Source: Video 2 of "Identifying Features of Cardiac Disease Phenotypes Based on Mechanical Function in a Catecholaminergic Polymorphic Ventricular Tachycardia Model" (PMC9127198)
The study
The authors make cardiomyocytes from induced pluripotent stem cells of a patient with an RyR2-H2464D mutation and of his unaffected mother (control). Cells grow on soft PDMS (10, 30 or 50 kPa) printed with Matrigel in a chevron pattern: 30 µm lanes linked by bridges at 15°. Spontaneous beating is filmed and measured.

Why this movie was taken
It illustrates the strain analysis. It is a computed map, not a direct image of cells. Digital image correlation tracked displacements in brightfield video (about 11 frames per second, 10x objective) relative to a first, relaxed frame. Colour gives second principal strain, ε2, in percent: dark blue is 0, through cyan and orange to yellow at -15; more negative means more shortening. White areas are masked as free of cells. Axes are in µm; the field is about 800 by 640 µm. There is one panel and no printed clock; frames may be repeated. The caption does not state cell line or stiffness.

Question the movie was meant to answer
How is contractile strain distributed over the patterned cells, and how does it change during a contraction event?

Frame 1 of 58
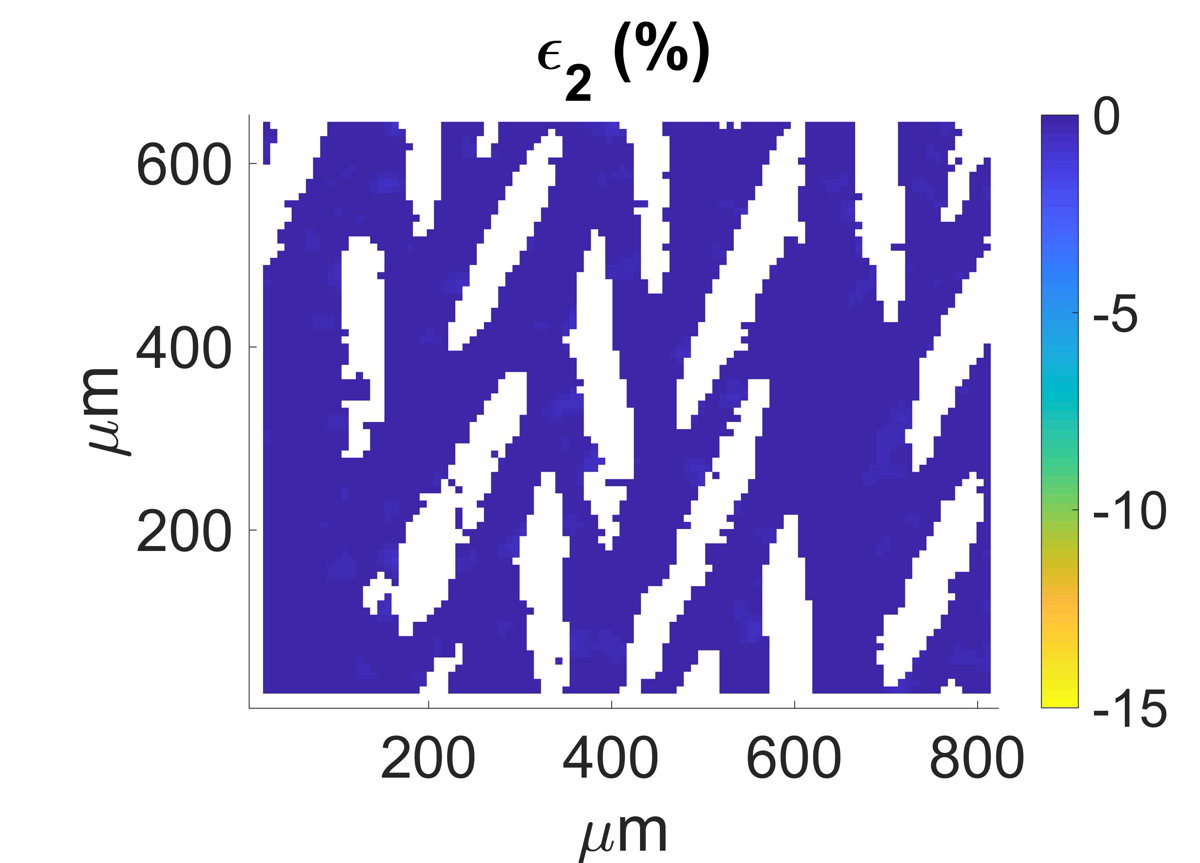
The cells here are human stem-cell-derived cardiomyocytes, joined into a branching sheet on soft PDMS. Printed Matrigel guides them into lanes linked by angled bridges, and the elongated cell-free gaps outline that network. Many strips of tissue between gaps are about 50 to 100 µm wide, and one junction right of centre is nearly 200 µm wide, so cells have probably spread well beyond the 30 µm printed lanes. The ragged gap outlines come from the mask; in the matching image of the cells (Supplementary Video 1) the edges are mostly smooth.

In such cells, a spontaneous action potential opens L-type calcium channels, and the entering calcium triggers RyR2 to release much more from the sarcoplasmic reticulum. Calcium binds troponin C, myosin pulls on actin and the sarcomeres shorten. SERCA and the sodium-calcium exchanger then clear the calcium, and the cells relax with help from elastic recoil of the substrate. Gap junctions normally carry excitation from cell to cell, so a connected network can beat together. CPVT mutations in RyR2 can make calcium release poorly controlled. This map's caption names no line, but its gaps and motion match Supplementary Video 1, labelled as control cells on 10 kPa PDMS, so this is almost certainly the unaffected line. The experiment asks where the cells shorten, and by how much, during a beat.

At this moment the network is at rest between beats: ε2 is near zero in every lane and bridge. The few patches slightly below zero are probably tracking noise. Zero means no shortening relative to the relaxed reference, so resting tension could still be present but would not register.

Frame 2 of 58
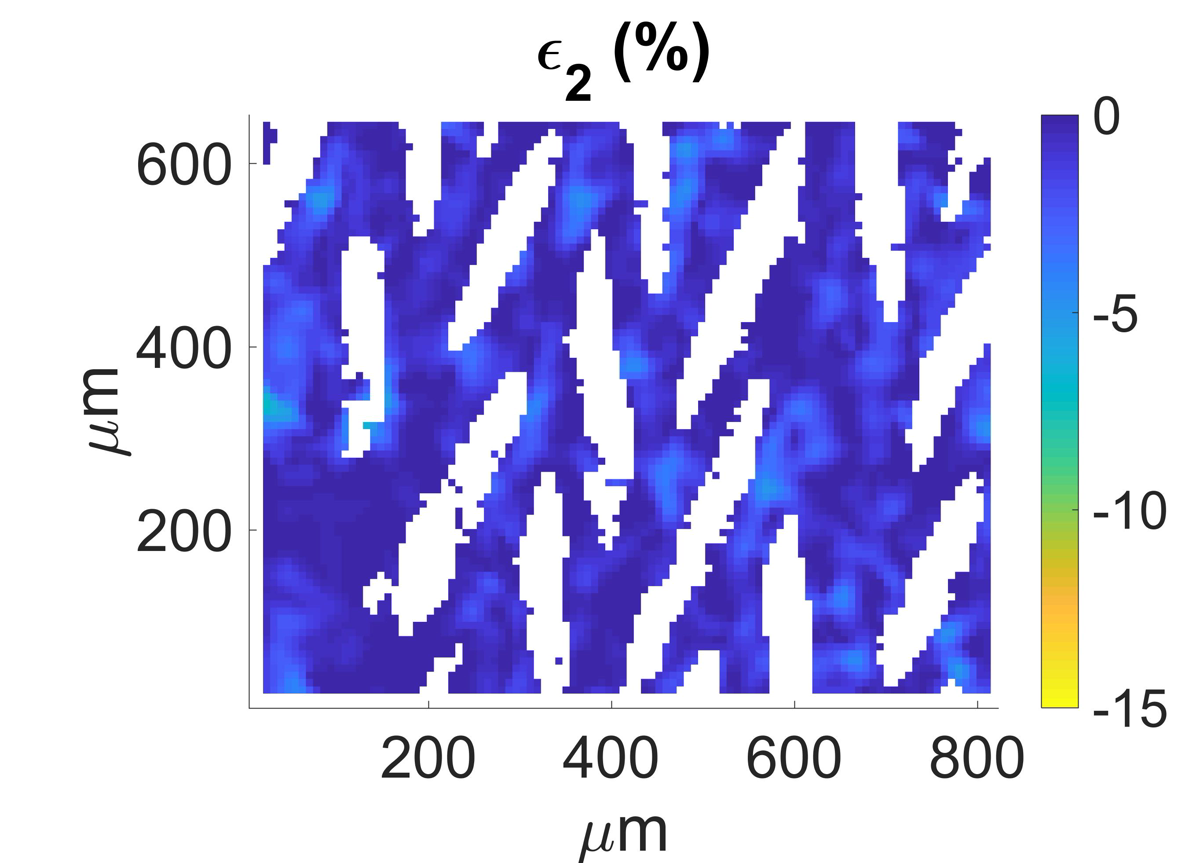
A contraction has begun across the network: within one frame, patches of cells in nearly every lane shorten by roughly 2 to 5%, with a few at the left side reaching about 6 to 7%. Patches hundreds of micrometres apart appear together, with no visible front. That fits a shared action potential: conduction in coupled stem-cell-derived cardiomyocytes is typically around centimetres per second or faster, so it would cross this field within about one frame interval (some 90 ms, if no frames are repeated). Calcium release and cross-bridge cycling are therefore probably under way in most of the sheet.

The shortening is nonetheless uneven. Much of the lower-left region and parts of the broad central junction stay near zero. Cells there may have weaker or less aligned myofibrils, be activated slightly later, or be held at length by contracting neighbours, so low strain does not prove inactivity. The highest values beside gaps and field edges deserve caution, because tracking is less reliable there.

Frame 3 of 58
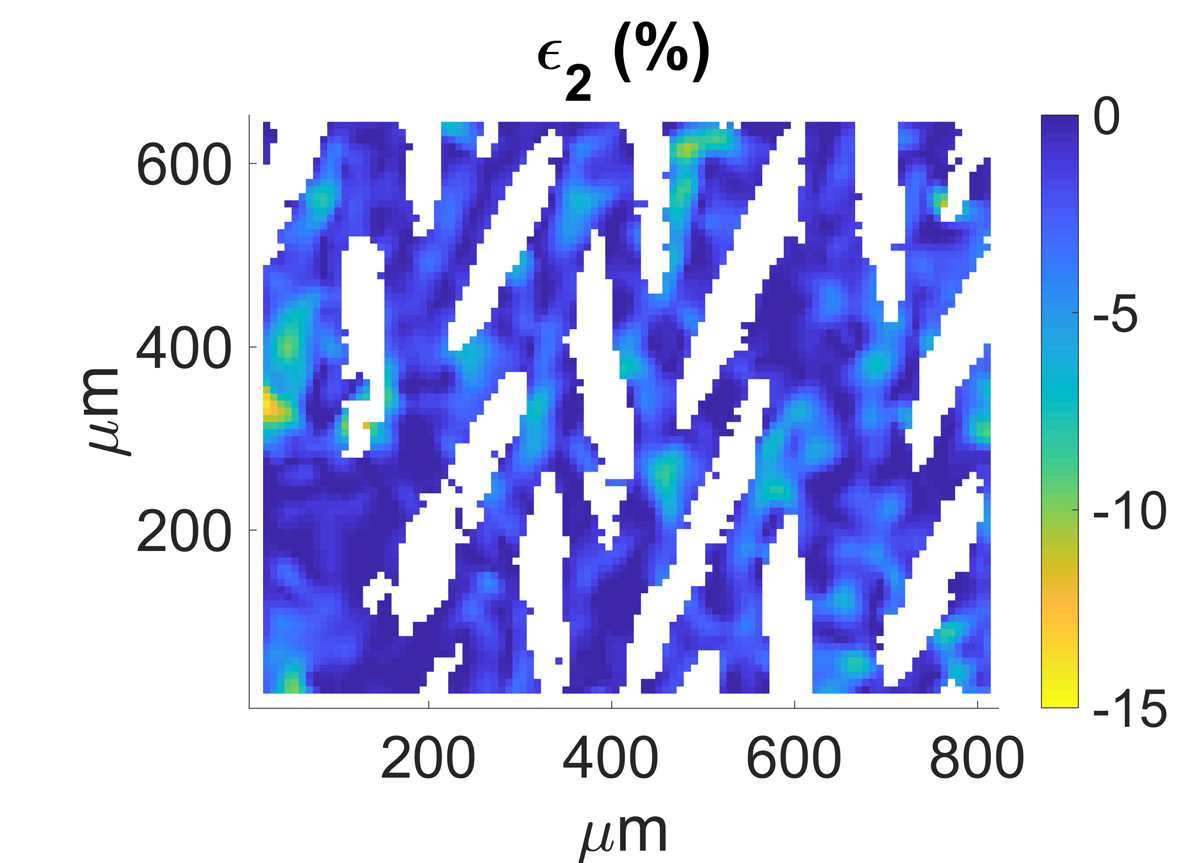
The cardiomyocytes are still in the rising phase of the beat, and shortening deepens mainly in the patches that led one frame ago. Many of these go from about 3-5% to 6-9%, and small spots at the left edge and beside gaps exceed 10%, where tracking is least certain. Calcium probably remains high enough for myosin heads to keep attaching and sliding actin, so force builds against the elastic PDMS and neighbouring cells.

The pattern scales up in place, with no sign of shortening sweeping across the network. The unevenness therefore looks more like a fixed property of each site, such as myofibril content, alignment or local load, than staggered excitation. Most of the lower-left region and the broad junction right of centre still shorten little, which weakens the earlier idea that they were merely late. They could be contracting nearly isometrically or being stretched by stronger neighbours, since this scale ends at zero and cannot show lengthening.

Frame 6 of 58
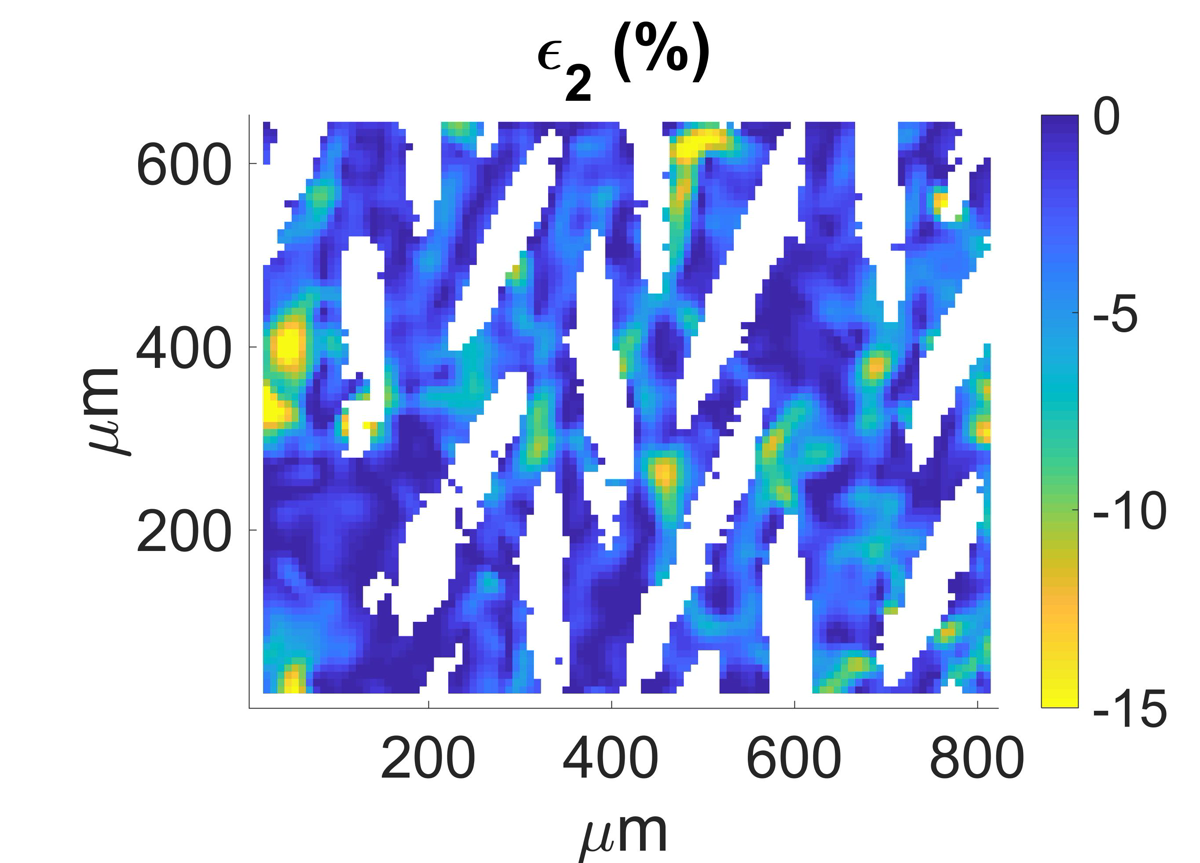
The cardiomyocytes are approaching the peak of contraction: shortening deepens at most established sites, but most of the gain comes early in the interval and the last step adds little. The shortening cells load the PDMS and their neighbours like springs, and under rising load cross-bridges shorten the sarcomeres more slowly. Cytosolic calcium has probably passed its maximum, since in cardiomyocytes it usually peaks before shortening does, so active force may now nearly balance elastic load.

Focal sites in the central lanes and near the right-hand junction reach about 12-13%, from roughly 7-8%. Patches at the left and along an upper gap reach the scale's -15% limit, so their true peak is unknown. Several strong foci lie away from the field border and grow smoothly, which favours real shortening over border error; a one-frame flash to the limit beside a lower gap is probably a tracking slip. The broad right-of-centre junction and much of the lower left still barely shorten near peak, making simple late activation less likely still.

One patch breaks the pattern. In an upper lane, cells that led the beat are already easing, from about 3.4 to 2.9% on average, while the rest of the network still gains. They may have relaxed early, or stronger neighbours may be pulling them back out, so the pattern is not perfectly fixed.

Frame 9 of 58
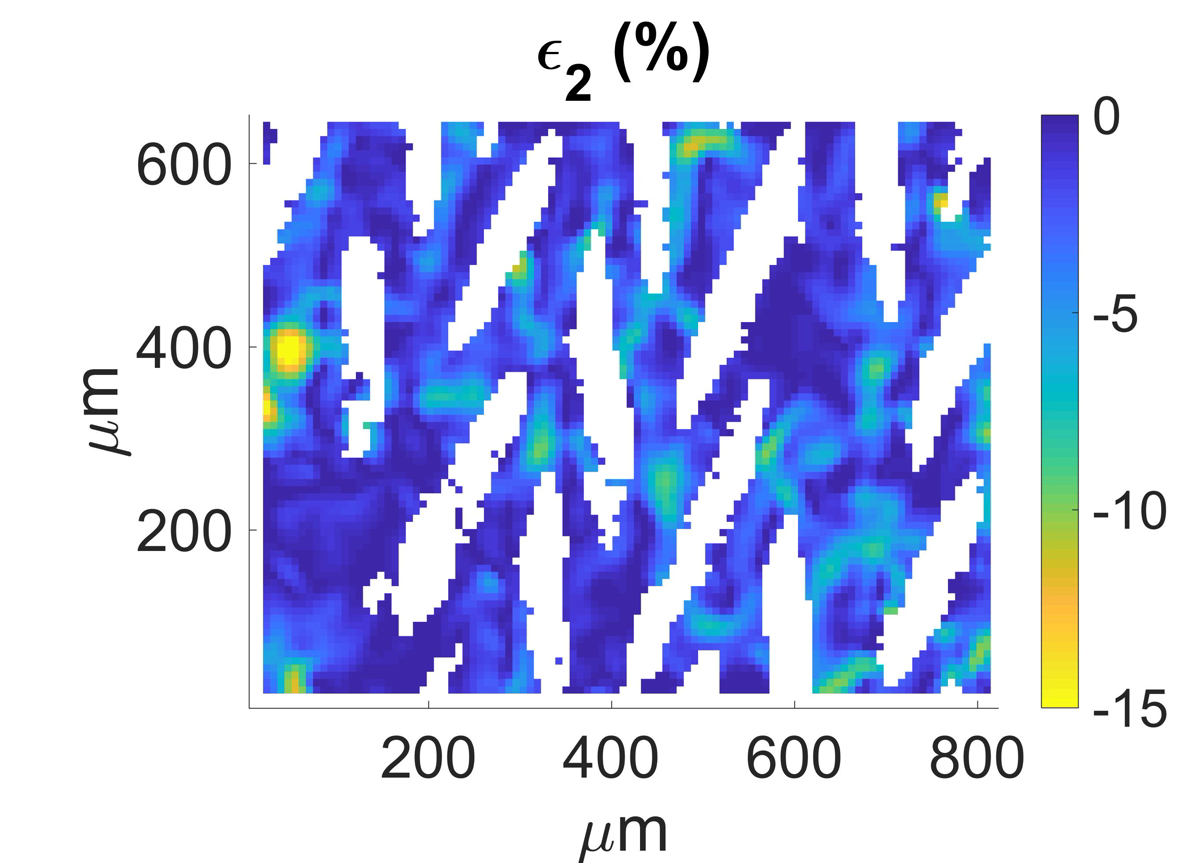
The cardiomyocytes have passed peak contraction and begun to relax: shortening holds almost steady at first, then falls most clearly in the last step. SERCA and the sodium-calcium exchanger are probably lowering cytosolic calcium, so thin filaments switch off and cross-bridges detach faster than they re-form. Once active force drops below the elastic load, the stretched PDMS and neighbouring tissue can re-lengthen the cells.

The strong central-lane focus eases from about 12-13% to 8%, the right-hand junction falls similarly, and the upper gap drops off the scale limit to about 11%. A patch at the left still sits at the limit, so its decline could be hidden.

Relaxation is not uniform. Cells in the lower right, and a small site at the tip of a central gap, hold or slightly deepen their shortening while others let go. They may clear calcium more slowly, or be taking up slack as neighbours yield; strain alone cannot separate these. The weakly shortening junction and lower left show no delayed contraction, which argues further against late activation.

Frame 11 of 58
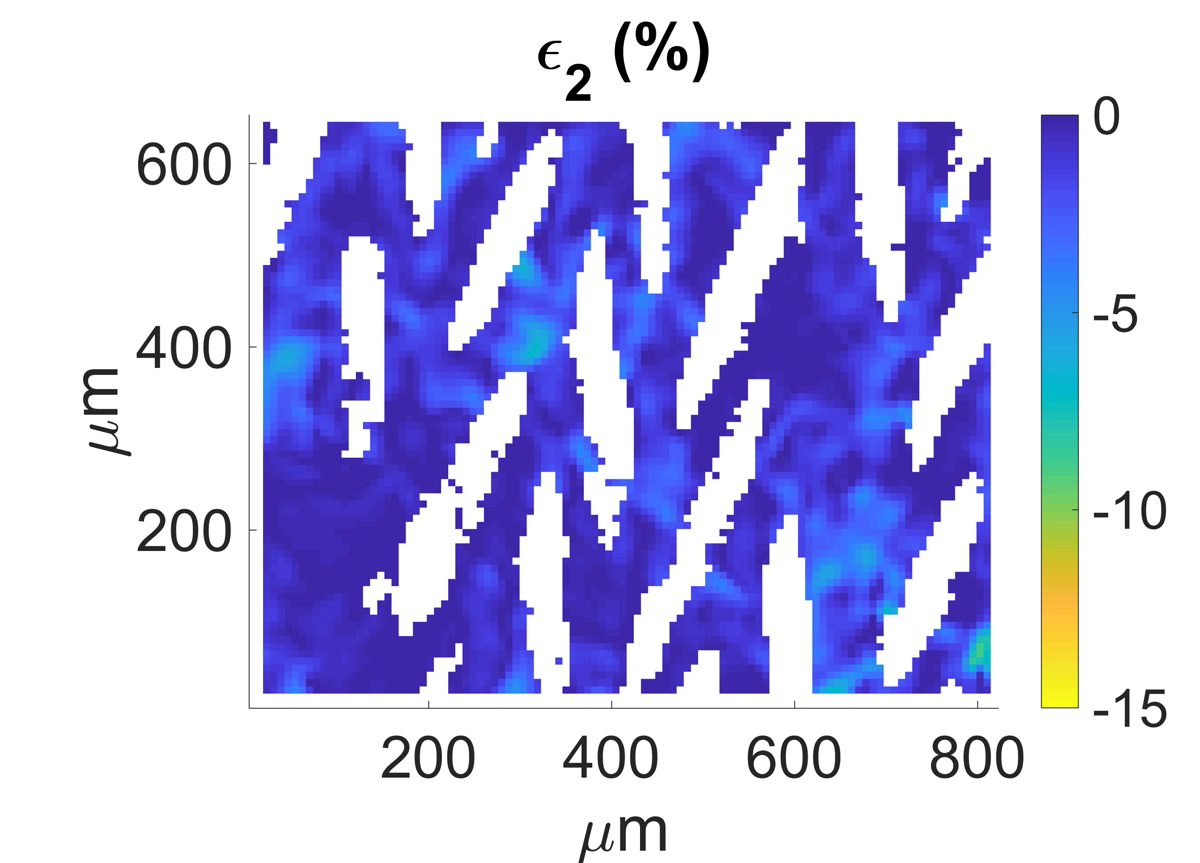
The cardiomyocytes are now in the fast phase of relaxation, and most of the network re-lengthens within two frame intervals. The left-hand patch comes off the scale limit to about 13%, then plunges to 5-6% in one step; the strong central-lane focus falls from about 8% to 3%, and the upper-gap patch from 11% to 3-4%. In isolated myofibrils, relaxation starts slowly and then accelerates once a few weaker sarcomeres give way and lengthen (PMC7932984). A similar give, driven by elastic recoil as calcium falls, probably contributes here.

Release remains staggered. Lower-right cells still hold about 5-8%. A site between two central gaps shortens slightly further, from about 4.5 to 5.2% on average with a core near 6-7%, just as a focus roughly 100 µm away lets go almost completely. This fits cells that still bear force, perhaps because their calcium is removed more slowly, and that take up slack once their neighbours stop pulling. Compression by re-lengthening neighbours could look similar. The low-strain junction and lower left stay near zero, with no late beat.

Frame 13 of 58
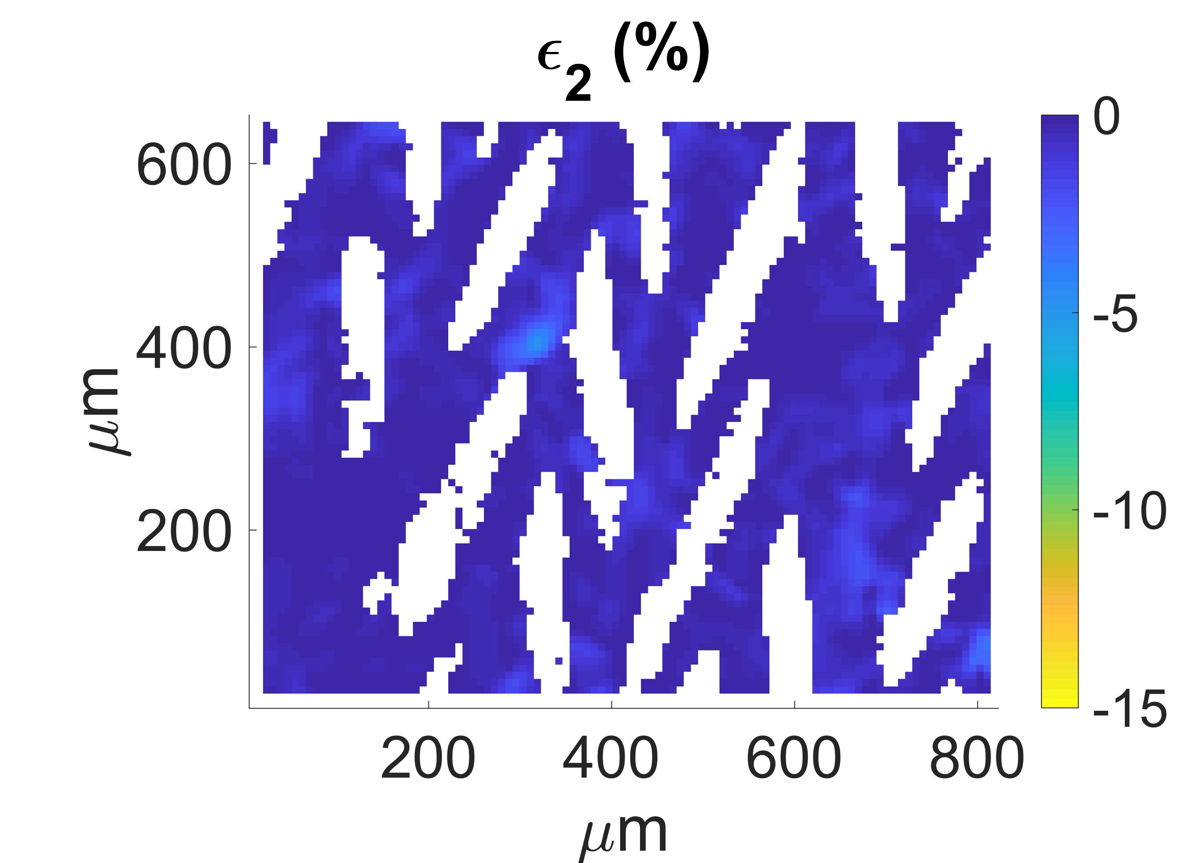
The cardiomyocytes are in the slowing tail of relaxation, and most lanes and bridges are back within about 1-2% of their resting length. The left-hand patch eases from 5-6% to below 2%, and the lower-right lane from about 5-6% to 2%, with the larger drop in the first step. Few force-bearing cross-bridges probably remain, while elastic recoil weakens as the PDMS and tissue approach their unloaded shape. This tail probably follows the last calcium removal and cross-bridge detachment, with some viscous drag.

The site between two central gaps is still the slowest: it barely changes at first, then falls from about 6% to 4-5%. Its neighbours are already nearly at rest, so slow local relaxation now seems somewhat likelier than compression by re-lengthening neighbours, though calcium was not measured. The right-hand edge focus also lags but drops to about 3-4%. No site re-shortens, so there is no mechanical sign of an aftercontraction so far.

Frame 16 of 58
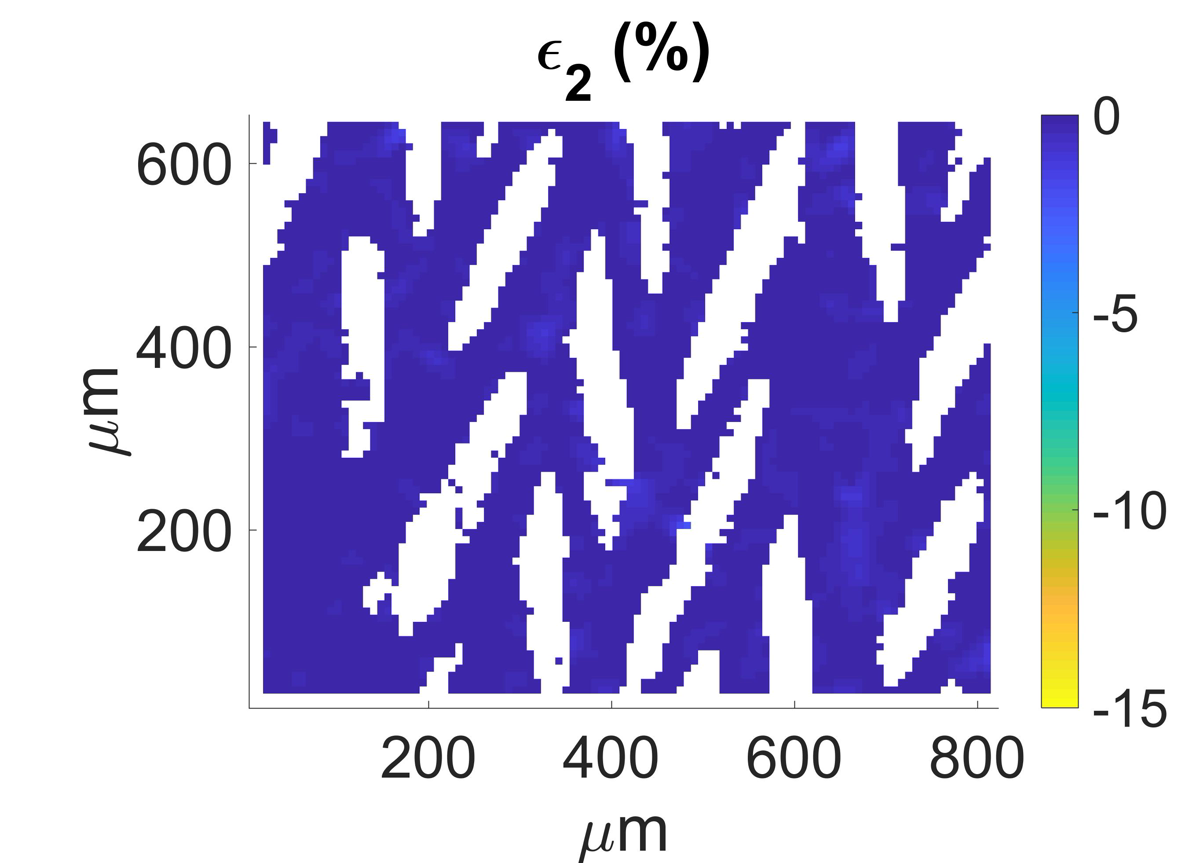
The cardiomyocytes complete relaxation and the network returns to diastole, with nearly all lanes and bridges within about 1% of their reference length. The slow site between two central gaps lets go smoothly, from 4-5% to about 3%, then 2% and below 1%, while its neighbours hardly move. That steady decay favours a local lag in calcium removal or cross-bridge detachment over compression by neighbours, although local stiffness or viscous drag could also slow it. The lower-right lane and right-hand edge focus fade over the same steps.

Recovery to near zero shows that the cells and PDMS behave almost elastically over this beat, with little residual shortening; resting tension remains invisible to this measure. If no frames are repeated, the beat lasted roughly 1.3 s, with relaxation slower than shortening. No patch re-shortens: the faint spots left beside gaps are at noise level. There is thus no visible aftercontraction, but small spontaneous calcium releases through RyR2 could occur without measurable strain.

